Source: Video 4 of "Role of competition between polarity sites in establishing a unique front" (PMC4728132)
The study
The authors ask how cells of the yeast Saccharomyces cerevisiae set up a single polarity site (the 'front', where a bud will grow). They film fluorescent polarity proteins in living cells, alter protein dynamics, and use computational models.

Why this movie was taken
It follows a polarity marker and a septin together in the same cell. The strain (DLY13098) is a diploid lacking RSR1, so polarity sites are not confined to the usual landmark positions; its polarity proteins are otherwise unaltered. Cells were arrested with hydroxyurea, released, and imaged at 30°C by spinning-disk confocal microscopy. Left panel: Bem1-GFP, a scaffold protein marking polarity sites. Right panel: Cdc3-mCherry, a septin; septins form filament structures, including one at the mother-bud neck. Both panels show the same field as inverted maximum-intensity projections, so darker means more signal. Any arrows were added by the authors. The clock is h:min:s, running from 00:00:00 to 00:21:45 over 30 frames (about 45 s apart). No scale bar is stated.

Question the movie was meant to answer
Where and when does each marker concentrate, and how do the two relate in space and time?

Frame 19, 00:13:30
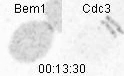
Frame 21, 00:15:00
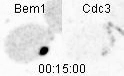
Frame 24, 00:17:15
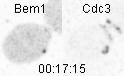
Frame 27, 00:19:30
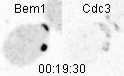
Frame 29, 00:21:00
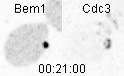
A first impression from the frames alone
The old division site regains Bem1 at each recovery of the front, as if both sites were released together. Seen: Bem1 is gone from the division plane at frames 15-18. It reappears there at frames 19-20, just before and during the return of the front, and fades as the front peaks (frames 21-22). During the next recovery it reappears as faint spots (frame 26) and a dense crescent (frame 27), then is lost by frame 28. My earlier reading of the frame 19 patch as residual cytokinetic Bem1 is weakened by this gap and repeat. Inference: a cell-wide inhibition may relax, or a refilled cytoplasmic pool may let two excitable sites fire, with the main front then winning. The second firing is stronger. Known: the GAP Rga1 normally blocks Cdc42 in the old division site, so a dense cluster there in a cell wild-type for RGA1 is notable; the block may be incomplete without Rsr1.

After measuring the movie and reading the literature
Old division site briefly competes as front recovers
In one yeast cell whose growth site faded and returned twice, the polarity protein Bem1 also flickered at the old division scar both times, once weakly and once strongly, but two other cells whose fronts dipped did not do this, and the authors had already noted a brief competitor at the old neck.

The main limits come first. The pattern was seen in one cell, for two of two front recoveries. Two other cells with a front dip did not show it (0 of 2). Its cause cannot be tested on these files.

After a yeast cell divides, the place where it separated from its partner is normally shut to new growth, largely by the GAP Rga1, with Gps1 acting in parallel. The first reader saw Bem1 return there twice as the growth site recovered.

The pixels bear this out. After the cytokinetic signal faded, the old site stayed at background in frames 15-18, rose at 19-20 (z 7.4, 8.5), fell, and rose again at 26-27 (z 9.0, 36.9), before being lost at 28. No other stretch of the cell's rim did this: 88 control segments reached at most z 4.4. The front was near zero at 18-19 and 25. The second event is clear, about five times cytoplasm, on this cell's outline between fragments of its own old septin ring. The first, about twice cytoplasm, starts between the two rings as they splay apart, so a late separation signal or the partner's membrane remains possible.

Cytoplasmic Bem1 moved opposite to the front (r = -0.72) and peaked before the second recovery. Refill is also simply where lost front protein goes, and old-site signal followed it only weakly (r = -0.26; 0.35 one frame earlier). In Video 1's upper cell and in Video 2 the front nearly vanished and returned, cytoplasm rose, and the old neck stayed flat, though the same measurement easily finds cytokinetic Bem1 there. In Video 1 the partner's side fired while the front was intact. Video 1's lower cell and Videos 3, 6 and 7 could not test it. The timing ranks first of 16 circular shifts, but on two events this is only suggestive.

The best reading uses the paper's own framework: negative feedback dismantles the front, a cluster may start elsewhere, and competition removes it. The legend already mentions a "second brief competitor" at the old neck and a fluctuating winner. Figure 2G appears to use this cell but plots only the first loser. What remains new is the faint earlier appearance and the timing.

Published work makes a leaky old site unsurprising: diploid daughters can show active Cdc42 at both poles, and Rga1's pattern there is fragmented and time-dependent. Global inhibition, shared-pool refill and chance cannot be separated here; many rsr1 cells in 3D with Cdc42-GTP and Rga1 markers are needed.

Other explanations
1. The f19-20 patch is a late cytokinetic/separation signal or the partner's (about 45% for that event). For: faint, linear, septum-wide, first between the two rings, as the rings splay. Against: four frames at background (f15-18); at f20 it hugs this cell's side.
2. A random competitor coinciding with recovery (about 25%). For: only two events, two negative cells, and partner firing in Video 1 without a front dip. Against: both begin within one frame of recovery; the rest of the rim did not fire in 88 segments. It overlaps with the best explanation, since competitors are expected when the front is weakest.
3. Cell-wide release of inhibition rather than shared-pool refill: not separable here; the two negative cells count against an obligatory form of either.
4. Projection, focus or rotation artefact: about 5% for f27, higher for f19-20 as the cell turns.
5. Weak Rga1/Gps1 block from genetic background or HU: not testable here.

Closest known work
Nearest: PMC4728132 (source; opened in passages): same cell and a brief competitor at the old neck. Left as new: only a fainter earlier appearance (f19-20, ambiguous) and the timing of both with front recovery, in one cell.
PMC3577668 (opened in passages): diploid daughters show Cdc42-GTP at the division site at cytokinesis, sometimes at both poles; Rga1 inhibits budding there. Same sites; differs in being a continuation from cytokinesis, with no return after front collapse.
PMC3582507 (opened in passages): in gps1 cells active Cdc42 accumulates at the old neck and cells rebud inside it; worse with rga1. Same place; mutant, and leads to budding.
PMC7328677 (review; opened in passages): Rga1 prevents repolarization in old division sites but has a fragmented or amorphous, time-dependent pattern; polarity proteins oscillate or wander.
Howell 2012 and Kuo 2014 are known here only as cited in the source; Okada 2013 (PMC3730058) only from its abstract. The 10 searches, matching titles and abstracts only, found no report of time-locked re-firing.

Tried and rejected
Against or weak: 0 of 2 other dipping cells; circular shift is top of 16 but on two events, with 0.48 at an adjacent shift; old site against cytoplasm r = -0.26 and 0.35; old site against front level, same frame, -0.08; partner's side in Video 1 fires without a front dip; one control rim segment reached z 4.4, at f22, so z 3-4 (f21, f28, f29) is not evidence. Discarded: first background estimate, because the cell drifts into that region at f23-27. Rejected: that every front recovery brings old-site Bem1. Could not be run: 3D placement, unsaturated front intensity, assignment of the f19 patch, Cdc42-GTP, Rga1, Cdc24-38A, more rsr1 cells. Rim control excludes neck and front, and cell outlines are thresholded.

